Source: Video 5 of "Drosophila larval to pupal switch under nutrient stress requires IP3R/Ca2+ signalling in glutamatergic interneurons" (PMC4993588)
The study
The authors ask which neurons let Drosophila larvae cope with a diet lacking protein and still form pupae, and what calcium signalling through the IP3 receptor does in them. They use genetics, live calcium imaging and light stimulation of chosen neurons.

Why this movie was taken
It tests for a functional connection between two groups of neurons. The brain is dissected from a control third-instar larva kept on a protein-deprived diet (sucrose and agar only) and imaged live in saline. Glutamatergic neurons marked by VGN6341-GAL4 express CsChrimson, a channel opened by red light (633 nm laser). Peptidergic neurons, including the medial neurosecretory cells (mNSCs) of the central brain, express the calcium sensor GCaMP6m (brighter when calcium rises), driven by dimm-LexA. The signal appears in false colour, apparently from dark blue (low) to green/yellow (high). Single panel, one confocal plane, 20x objective, one frame every 1.5 s; the printed clock runs from 0 to 660 s. No scale bar; individual cells are not labelled, and the time of the red light is not given in the caption.

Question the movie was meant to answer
Does calcium in the peptidergic neurons change when the VGN6341 neurons are activated by light, and if so, in which cells, when and how?

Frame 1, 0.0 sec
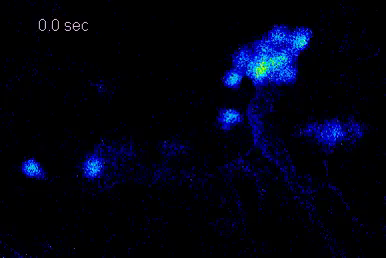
The peptidergic neurons are probably at rest here, before stimulation, with low to moderate calcium. They are neurosecretory cells: dimm marks neurons that pack peptides into dense-core vesicles and release them when calcium rises. The tight group of touching cell bodies is probably the mNSCs, since it sends a faint bundle of neurites away from its base, as these cells do on their way to release sites; in other work, mNSCs include insulin-producing cells whose axons reach the ring gland and adjacent sites, where they release peptides that govern growth and development. Several isolated dimm cells lie outside the cluster and may serve as a comparison.

The VGN6341 glutamatergic neurons carry no visible reporter in this channel. Red light should open CsChrimson, depolarise them and release glutamate; if they connect to the peptidergic cells, directly or through interneurons, GCaMP6m should brighten. On a protein-free diet, such a link could let the larva control peptide release and so pupariation.

GCaMP6m is uneven: one or two somata in the cluster's centre are brightest, while most others and the neurites are dim. This could reflect differing resting calcium, but sensor level, overlapping cells and focal depth could do the same, so each cell's change over time matters more than its starting brightness.

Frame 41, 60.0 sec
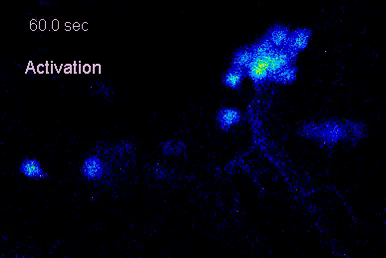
The peptidergic neurons are not silent in this first minute: single somata drift up and down by about 10-25% of their displayed signal over 10-30 seconds, each on its own schedule. The central mNSC soma stays brightest, but it gains slightly over the first 20 seconds and then falls by about a fifth between 50 and 60 seconds. Its touching neighbour does nearly the opposite, dimming until about 36 seconds and brightening by about a quarter by 50-55. The inner of the two most distant isolated cells loses about a quarter of its signal by 45 seconds and is only starting to recover.

These changes fill whole somata and are not shared, so they probably reflect weak calcium activity of each cell rather than a focus change, which should affect neighbours together. No wave passes between cells, and the neurite bundle stays level. The absence of a common rise also argues against a growing response to the imaging light, though a constant low drive through CsChrimson cannot be excluded.

The "Activation" label appears at 60 seconds and probably marks the start of red light on the VGN6341 neurons. The moving baseline matters: a response must exceed these spontaneous changes, or be shared or time-locked.

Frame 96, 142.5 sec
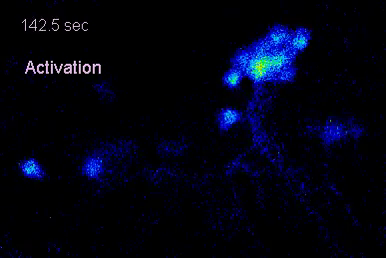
The peptidergic neurons show no common, lasting response in the first 80 seconds of labelled activation, although several cells brighten for a while. The central mNSC soma recovers from its low at 60 seconds, peaks near 97-99 seconds about a tenth above its average for the first minute, and is back at that average by 110. Its neighbour stays 10-20% above its first-minute average until about 125 seconds and then subsides. The inner distant isolated cell climbs to a peak at about 80-100 seconds.

This cluster of gains after the label is tempting, but the neighbour's rise began about 15 seconds before it and the isolated cell was already recovering from its own dip. Their timing fits continuing spontaneous activity at least as well as a light-driven response. The neurite bundle is also a few percent brighter from about 80 seconds, too little to separate from a small focus change. The small edge soma dips near 126 seconds and recovers by 144.

The broad cell lateral to the bundle fades progressively from about 110 seconds, and the soma on the cluster's lower edge dims and recovers. Fast excitation should have raised many somata within seconds of light onset; this did not happen. Slow input through interneurons, a modulator or IP3-dependent release remains possible. Glutamate can also inhibit fly neurons through chloride channels, but no fall is shared by all the cells.

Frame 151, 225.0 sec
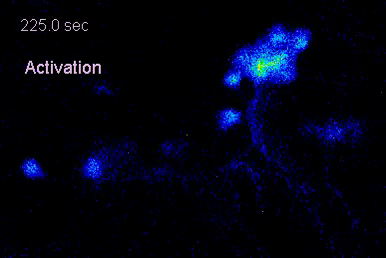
The soma on the cluster's lower edge shows the largest change of this interval, a calcium signal fall rather than a rise: it dims to about two-thirds of its first-minute level at 162-171 seconds and regains that level by about 198. The broad lateral cell dips with it and recovers partly. The pair could share an inhibitory input or intrinsic drive, and glutamate-gated chloride channels are one possible route, but a local tilt in focus on that side could also contribute. The other mNSC somata do not fall together with them.

The central soma and its neighbour keep varying separately. The neighbour is about a fifth above its first-minute average near 171 seconds, while the central soma is low at 162 and brightest at about 198. The small edge soma dips again at 162 and brightens at about 180 before subsiding, so its gain at 142 was one of several brief episodes. The neurite bundle holds its level.

After about 165 seconds of labelled activation there is still no shared rise, so direct, fast excitation of these somata is unlikely if the red light is effective. Slow build-up through a modulator or IP3-dependent store release has no visible support either, since no cell climbs steadily.

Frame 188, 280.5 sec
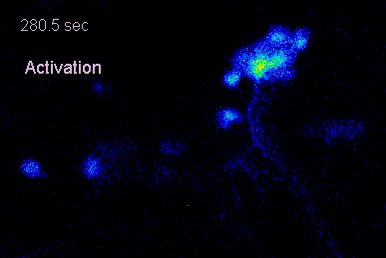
The central mNSC soma recovers from a low at about 234 seconds and reaches its first-minute average again by about 270-280. It gains roughly 12% in half a minute but does not exceed its pre-activation level, so this is not evidence of a delayed response. Its neighbour peaks separately near 261 seconds and has subsided by 270.

The lower-edge soma drops again, losing about a third of its signal between 261 and 275 seconds, and the broad lateral cell fades over the same period. This is the second clear fall these two share, with about 110 seconds between them. Common inhibition or a shared rhythm could cause it; a small repeated tilt of the tissue is the main alternative, because both lie on the same side. The small edge soma brightens at about 260-280 seconds, while the inner distant cell reaches a low near 270, so cells are again moving in different directions.

The neurite bundle shows no net change. About 220 seconds into labelled activation, the VGN6341 neurons have not visibly recruited the mNSCs as a group. A modulator accumulating in the tissue, or IP3-dependent release feeding on itself, should raise a cell above its baseline and keep it there; neither has happened.

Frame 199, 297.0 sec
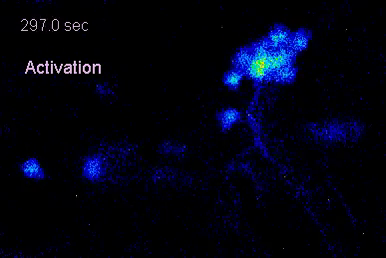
The lower-edge mNSC soma regains its calcium signal over these 16 seconds, rising from about three-quarters of its first-minute level at 280 to that level at 295. The broad lateral cell begins to recover late in the same interval. Their earlier falls were therefore reversible, not simple bleaching, and the two again move roughly together; shared input or a small local focus change could explain this.

The central soma slips slightly, from its first-minute average to about 5% below it, and its neighbour dips and returns. The central soma thus shows no plateau above baseline. The uppermost soma is low at about 285 seconds and recovers, the outermost isolated cell brightens gradually, and the small edge soma subsides slightly. Gains and losses in different cells argue against a common excitatory drive arriving now.

Self-reinforcing IP3-dependent release would be expected to climb or spread between mNSCs if they were coupled, and neither is visible. The neurite bundle is unchanged. After nearly four minutes of labelled activation, a delayed response remains possible but has no support here.

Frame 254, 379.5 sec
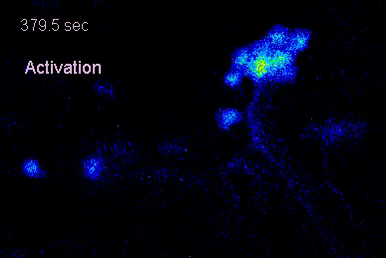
The mNSC soma on the flank nearest the small edge cell gives the clearest gain so far: its signal climbs from about its first-minute level near 300 seconds to about 30% above it at 380. The rise is slow and cell-wide, and it begins about 240 seconds into labelled activation. A real calcium rise in one mNSC is plausible, through slow modulation, IP3-dependent release or its own activity; a gradual shift of this soma into the focal plane could also contribute, because a faint distant cell is becoming clearer meanwhile. One late rise in one cell does not show that VGN6341 neurons caused it.

The central soma stays near its first-minute average. Its neighbour rises by 10-15% from about 324 to 360 seconds and holds. The small edge soma brightens at about 333-342 seconds and falls to about 13% below its first-minute level by 378, moving opposite to the flank soma. The lower-edge soma continues to dip and recover. The mNSCs therefore still act as separate cells rather than one driven group.

The lateral cell is at about half its starting signal and the two distant cells are about a sixth lower, while the central soma is hardly changed. Bleaching or drift could hide a small slow calcium rise in cells that look steady. The neurite bundle is slightly brighter than in the first minute, by about 10%, which is too small to assign to calcium.

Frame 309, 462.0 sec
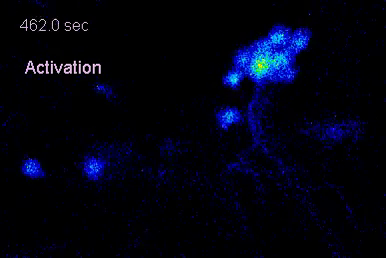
The flank mNSC soma loses its raised calcium signal: from about 30% above its first-minute level near 382 seconds it falls to that level by about 396-400. It then brightens to about 17% above by 432-441 and falls again by 460. The rise seen before was therefore a slow transient, and light labelled as continuous did not sustain it. Such ups and downs fit this cell's own activity, or intermittent input, better than a steadily accumulating modulator.

The central soma's neighbour keeps a 10-15% gain until about 405 seconds and then declines, ending slightly below its first-minute level. The central soma itself stays within a few percent. The small edge soma brightens at about 414-432 seconds and subsides, and the lower-edge soma drops by about a third between 414 and 432 before recovering. These cells touch or lie close together but keep separate time courses, which argues against strong coupling or calcium spreading between somata.

The distant isolated cells vary around a lower level than at the start, and the neurite bundle shows no lasting gain. After 400 seconds of labelled activation, the mNSCs show individual slow activity but no group response.

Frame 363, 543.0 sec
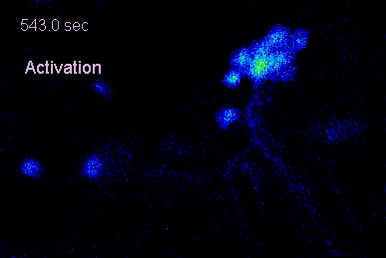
The peptidergic neurons again show opposite, separate changes about 480 seconds into labelled activation. The flank mNSC soma brightens from near its first-minute level at 468 seconds to about 20% above it by 504 and about 27% by 543, with little loss between. The central soma and its neighbour end lower, each about 16-18% below their first-minute levels at 543. A common drive to the cluster should not split touching cells like this.

Part of the pattern is probably tissue movement. Between about 470 and 510 seconds the faint distant cell becomes clearer while the outermost cluster soma falls to about 70% of its first-minute level, and the isolated neighbour of the small edge soma is dimmer than before. A slight tilt or focus shift would bring some cells into the plane and take others out, so the slow gain in the flank soma cannot be called a calcium rise with confidence.

Faster changes continue on top of this. The lower-edge soma falls to less than 60% near 495 seconds and partly recovers within 15 seconds. The small edge soma brightens near 516, is about a fifth lower by 530 and recovers by 543. They resemble the changes seen before the label, so they need no VGN6341 input.

GCaMP6m gives no evidence here that VGN6341 activation drives the mNSC somata together; calcium and release along the neurites remain untested.

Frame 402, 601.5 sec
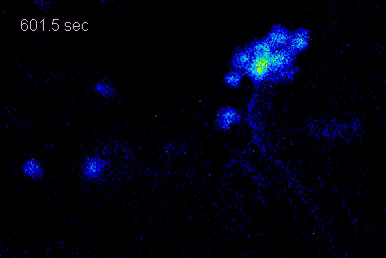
The peptidergic neurons probably leave the red-light period at the end of this interval, since the "Activation" label is last present at 600.0 seconds and gone at 601.5. No immediate common fall is visible, but one frame is too short to judge this; GCaMP6m needs up to seconds to report a drop in calcium.

Before that, the central mNSC soma and its neighbour move in opposite directions. The neighbour brightens by about a quarter between 550 and 572 seconds and then subsides, while the central soma is low at 565-572, having briefly recovered at 558, and regains signal by 600. Touching cells in opposite phase again point to cell-by-cell activity rather than a shared drive.

The flank soma stays about 20% above its first-minute level until about 595 seconds. The small edge soma dims from about 572 and falls further around 600, so its decline began before the label went. The outermost cluster soma is weakest near 572 and recovers by 586, and the isolated neighbour of the small edge soma brightens by somewhat under a tenth near 580 before fading. The distant isolated cells stay low.

Nothing in the last minute of labelled activation separates light-driven activity from the fluctuations present before it. The final minute should show whether anything reverses together.

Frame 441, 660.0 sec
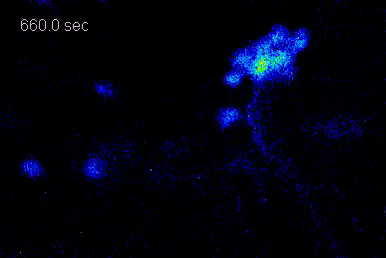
The peptidergic neurons continue their separate, slow calcium fluctuations for the minute after the label disappears, with no common fall or rebound. The flank mNSC soma does drop, from about 20% above its first-minute level to about 4% above it within 10 seconds of the label ending. This is the only clear loss close to light-off that fits a driven signal ending, but the same cell made a similar fall at about 385-400 seconds under the label and rises again by 656 without it. Its own activity is therefore the simpler explanation.

The central soma dips near 610 seconds and then stays about 10% below its first-minute level. Its neighbour brightens to about 621 seconds, dims by 642 and brightens again. The small edge soma recovers from its low near 600 by about 635 and dims by 649. The lower-edge soma still dips near 621 and 656, with a recovery between them, so its repeated falls do not require the labelled light. The uppermost soma fades at the end, and the neurite bundle holds its level.

Overall, single somata vary by 10-30% before, during and after labelled activation, and the mNSCs show no strong, fast or synchronous response to the VGN6341 neurons. A small slow effect on one or a few cells would need repeated light pulses and a no-CsChrimson control. Even that would not separate direct from indirect input, or store release from calcium entry.

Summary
The peptidergic neurons were tested here as targets of the VGN6341 glutamatergic neurons. Red light should open CsChrimson, depolarise the VGN6341 cells and release glutamate; input reaching the dimm cells, directly or through interneurons, could change GCaMP6m and peptide release. The cluster that sends out a neurite bundle is probably the mNSCs.

From 0 to 60 seconds single somata already rose and fell by about 10-25% of their displayed signal, each on its own schedule. The "Activation" label was present from 60.0 to 600.0 seconds. Throughout it, the same kind of slow, separate activity continued, and no fast, shared or spreading rise occurred. The central soma stayed brightest and never kept a level above its first minute; it ended about 10% lower. Its neighbour was raised at about 80-125 seconds, but this began before the label. The flank soma climbed by about 30% between 300 and 380 seconds, fell back by 400 and rose again later. The lower-edge soma dipped repeatedly by about a third. After the label went, the flank soma dropped and then recovered, while other cells went on fluctuating. Several cells outside the cluster faded steadily while a faint distant cell became clearer, so bleaching and some focus drift are likely.

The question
The movie answers the question only partly. Calcium does change in the peptidergic somata, but it changes before, during and after labelled VGN6341 activation, and the cells do not respond together. At the start of the label only the inner distant isolated cell gained unusually much, and it was already recovering from a dip. At its end only the flank soma fell unusually much, and it recovered without light. In most of the cells checked, a sustained step of about 15% at light onset would have stood out; in the central and lower-edge somata it could have been lost in their own variation.

The best candidate response is the slow flank-soma rise at 300-380 seconds. It is late, confined to one cell and not sustained, and focus drift could add to it. I therefore cannot confirm a functional connection, nor rule out a weak, slow or inhibitory one. In other work, stimulating these glutamatergic neurons is reported to cause peptide release from the mNSCs (PMC6246885), so a link may exist that this plane and single long stimulus do not show. Several brains, repeated pulses and a control lacking CsChrimson would be needed. Even a confirmed rise would not show direct input or IP3-receptor involvement.

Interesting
Each mNSC has its own slow activity: the central soma and its neighbour touch but vary independently, and are in opposite phase near 565-572 seconds. The two halves of a soma change together, so this is more than frame noise. Confidence is moderate that calcium causes it; a calcium-insensitive reference protein and volume imaging would test this, and tetrodotoxin would show whether spiking is needed.

The lower-edge soma and the broad lateral cell dip together, most clearly at about 165-171 and 275-280 seconds under the label. They may share an inhibitory input, and glutamate-gated chloride channels are one possibility. Confidence is low, because both lie on the same side and a slight tilt could do this; the lower-edge soma also keeps dipping after the label. Imaging in depth, with and without those channels, would separate the two.

Steady signal may hide a small rise. The central soma loses only about 10% by 660 seconds, while the two most distant bright cells lose about a third and the lateral cell about two-thirds. If bleaching is similar in all cells, the mNSCs may have gained some calcium, but unequal focus drift is at least as likely. A reference protein would again decide.

